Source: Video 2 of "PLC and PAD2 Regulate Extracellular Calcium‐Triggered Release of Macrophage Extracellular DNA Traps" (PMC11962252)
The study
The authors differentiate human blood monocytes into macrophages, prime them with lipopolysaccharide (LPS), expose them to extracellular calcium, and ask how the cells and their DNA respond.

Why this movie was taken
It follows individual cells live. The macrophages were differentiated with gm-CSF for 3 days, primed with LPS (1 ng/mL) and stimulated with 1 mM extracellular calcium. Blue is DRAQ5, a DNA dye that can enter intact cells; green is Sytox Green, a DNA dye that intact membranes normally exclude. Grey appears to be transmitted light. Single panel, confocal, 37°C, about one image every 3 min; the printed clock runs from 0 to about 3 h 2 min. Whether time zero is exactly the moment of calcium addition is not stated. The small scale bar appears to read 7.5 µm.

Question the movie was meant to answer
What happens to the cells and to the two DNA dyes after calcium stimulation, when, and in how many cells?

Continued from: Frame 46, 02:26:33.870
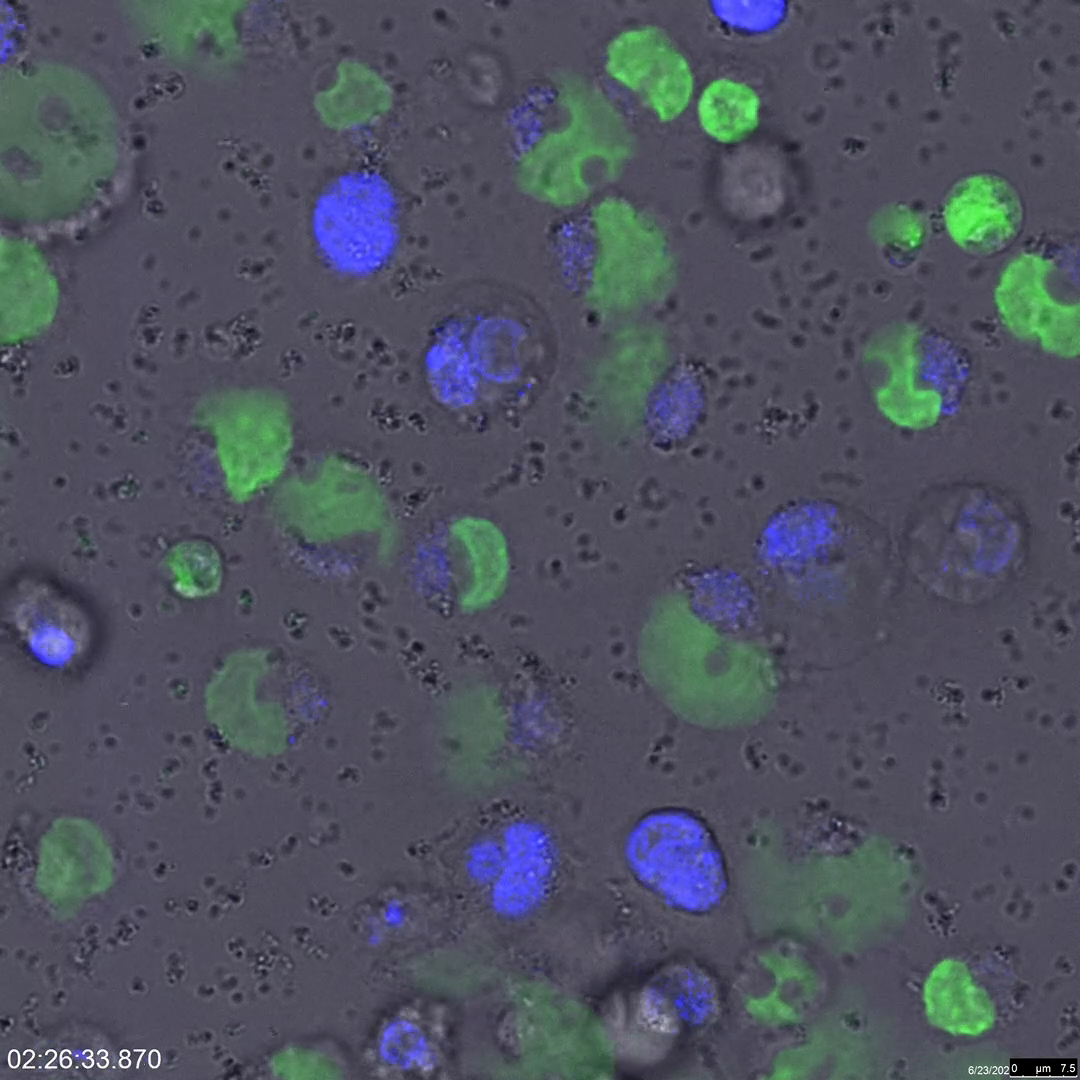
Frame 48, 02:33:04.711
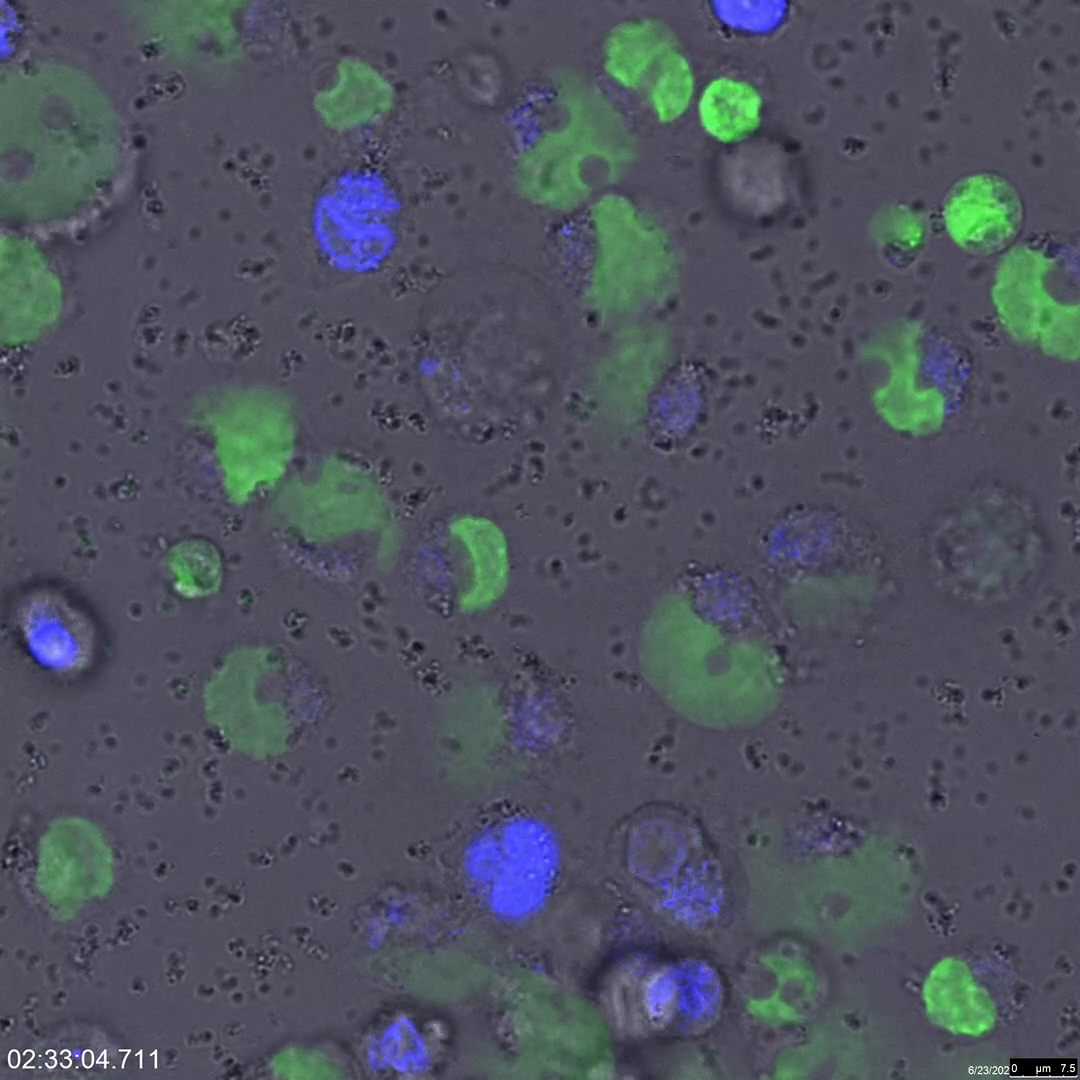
The swollen macrophages now go on to lose their barrier. The upper cell of the central-right pair admits faint Sytox beside its dimming puncta by 150 minutes and more by 153, and the right-hand cell follows with a granular haze as its outline breaks up. The upper-central cell expands into a pale ghost and loses its hollow nucleus and most puncta by 150 minutes, yet shows no clear Sytox at 153. Ballooning can therefore precede detectable dye entry by more than six minutes, perhaps because early pores pass ions and water before much dye.

The oval cell above the lower clump changes abruptly: dense and sharp-edged at 150 minutes, by 153 it is pale, with a thin DRAQ5 nuclear rim beside surviving puncta. This again fits nuclear DRAQ5 loss first, so it is probably next. Its left neighbour's two DRAQ5 lobes broaden together, while the DRAQ5 of the lower cell in the upper-left pair develops clefts; both still exclude Sytox.

The brighter puncta I noted in lysed cells dim by a third or more in several of them within three minutes. A pulse of DRAQ5 released as three cells ballooned together, briefly bound and then diluted, would explain this, though short-term fluctuation remains possible.

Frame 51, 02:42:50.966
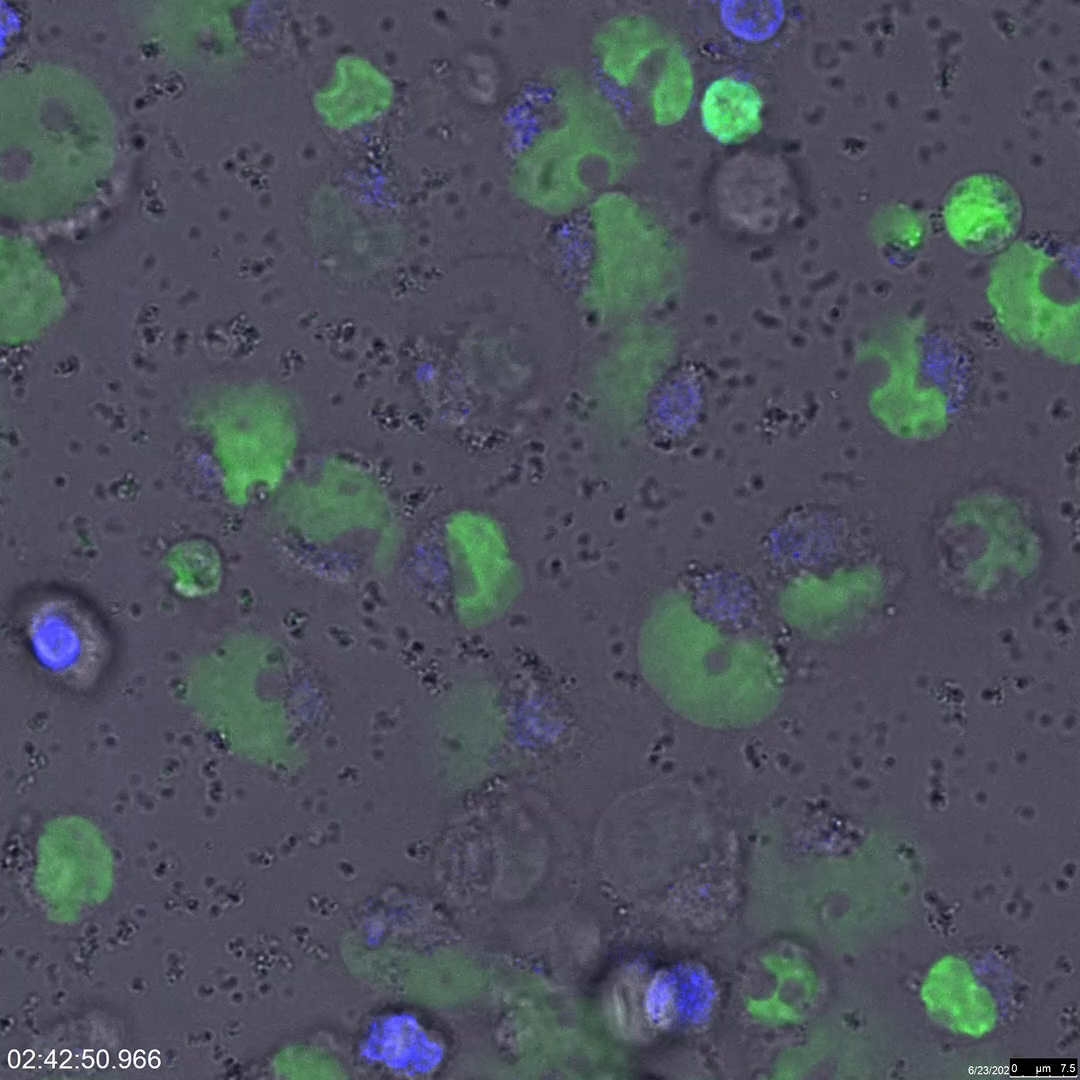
Three more macrophages collapse, each passing through a pale, swollen stage before any clear Sytox signal. The oval cell above the lower clump, predicted earlier, loses its nuclear DRAQ5 rim and balloons by 156 minutes. Its left neighbour shows the steps best: one lobe hollows into a DRAQ5-rimmed nucleus at 156 while the other stays bright, then both nearly empty by 160. So those lobes were probably nucleus plus cytoplasmic compartments. Both ghosts still exclude detectable Sytox at 163.

The lower cell of the upper-left pair, clefted at 153, is a ghost by 156 and faintly Sytox-positive by 160. The upper-central ghost takes about 13 minutes from ballooning to a similar trace. Pore number or size may set this lag, though DNA diluted in a swollen nucleus would also look dim.

Sytox brightens in the upper cell of the central-right pair. Older nuclei broaden, one raggedly, without long strands in this plane. The top-edge cell's DRAQ5 now hollows to a rim, so it may be next; only about half a dozen cells look intact.

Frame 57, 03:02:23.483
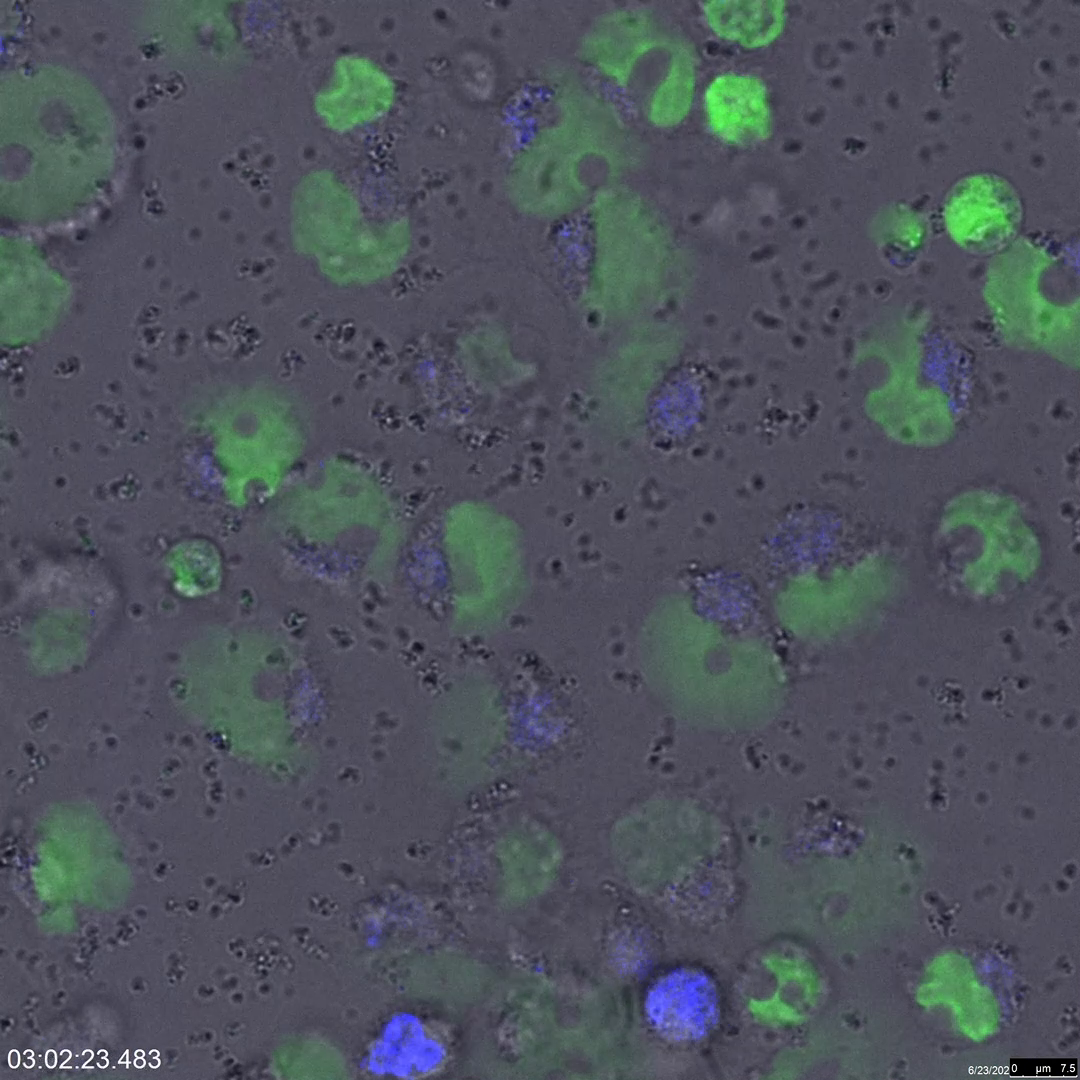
The macrophages have nearly completed their staggered lysis: by three hours almost all in view admit Sytox, and only two DRAQ5-rich cells in the lower clump still look clearly intact. The contracted cell near the left corpse is dense at 166 minutes. By 169 it is a pale, swollen ghost with residual DRAQ5, and by 173 it has lost nearly all of that and shows a Sytox trace. The top-edge cell dims by 166, shows a Sytox trace by 169 and is strongly positive by the end. A raised round cell near the top collapses at 166 into a pale remnant with no Sytox in this plane.

Both ghosts above the lower clump slowly gain Sytox, and the lower cell of the upper-left pair brightens into a bean-shaped nucleus, consistent with pores that pass water and ions well before much dye. The lower-left nucleus instead spreads into a ragged haze, probably after envelope rupture.

In older lysed cells the DNA signal keeps thinning while the right-hand corpse holds steady, so bleaching is unlikely and DNA is probably dispersing. No long strands appear, but one optical plane could miss them; lysis with dispersing DNA and early trap release both remain possible, and pyroptosis is untested. DRAQ5 puncta persist in many long-permeable corpses, so compartment emptying is not a consistent late step.

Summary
Macrophages sense their surroundings through receptors and phagocytosis; here, LPS-primed cells meet 1 mM calcium. For the first hour almost all keep their membranes intact while ruffling, spreading and contracting; only two small round cells are Sytox-positive at clock zero. Dark grains about 1 µm across, probably calcium phosphate, appear around 16 to 20 minutes and touch many cells, but uptake is unproven.

One macrophage swells and fails at 62 to 65 minutes. Lysis then spreads asynchronously from about 98 minutes, accelerates between 117 and 127, and continues to the end at 182, when only two cells look clearly intact. Late survivors brighten several-fold in DRAQ5, then collapse within one or two images. Many cells balloon and lose nuclear DRAQ5 before Sytox enters, suggesting that water and ions cross the failing membrane before much dye binds DNA. Nuclei then brighten into discs or crescents, and many spread severalfold. Swelling before dye entry fits pyroptosis, but in mouse macrophages pyroptotic nuclei round up and condense at rupture (PMC6294780), unlike the spreading here. In neutrophil traps chromatin swells before the membrane bursts (PMC6138659), whereas much of the spreading here follows dye entry. Neither mechanism was tested.

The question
Nearly all macrophages move from DRAQ5-positive and Sytox-excluding to swollen and Sytox-positive. Sytox marks two cells at 0 and 58 minutes, roughly a dozen by 117, about two thirds by 143, and almost all by 182. Of 32 traced macrophages, one crosses at 65 minutes, 22 between 98 and 137, and nine later. Nuclear DRAQ5 usually fades minutes before Sytox appears, while DRAQ5 puncta often persist.

The authors describe this as macrophage extracellular trap release. The movie shows DNA becoming accessible and spreading, but no long strands. A single plane could miss them: in the companion fixed stack, after the same stimulus for three hours, DNA threads run between cells. Edge cells and the lower clump prevent an exact count. This movie does not show that calcium is the cause: there is no untreated or unprimed control, the time of addition is unstated, and dye or light toxicity is possible. In the companion movie with punicalagin many nuclei stay compact, but that field is sparser and displayed differently, and the drug can also block inflammasome activation upstream (PMC6294780).

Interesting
1. Ballooning precedes visible Sytox, by about 13 minutes in the upper-central cell. Pores may pass ions and water before much dye, or diluted DNA may look dim. The lag is clear; its cause is not. Image dyes of several sizes with a volume marker, with and without gasdermin D or NINJ1.

2. Sytox-positive DNA spreads about fivefold in area in the lower central-right cell and threefold in the lower-right and top-centre cells, often around smooth round gaps. In several cells total Sytox in the plane then falls by half or more while an old corpse stays constant, so the DNA probably disperses or leaves the plane. I am confident of the spreading, unsure of the gaps. Label lamin, histones and nucleoli in stacks, and inhibit PAD4 or proteases.

3. DRAQ5 puncta persist beside lysed nuclei through 182 minutes and brighten briefly at 147, when three neighbours collapse together. A compartment outside the main DNA mass seems to survive membrane failure and bind released dye. Lysosomes are a moderate guess; mitochondria or ingested DNA are possible. Co-label with LAMP1 and a mitochondrial marker, and test DNase sensitivity in fixed, permeabilised cells.

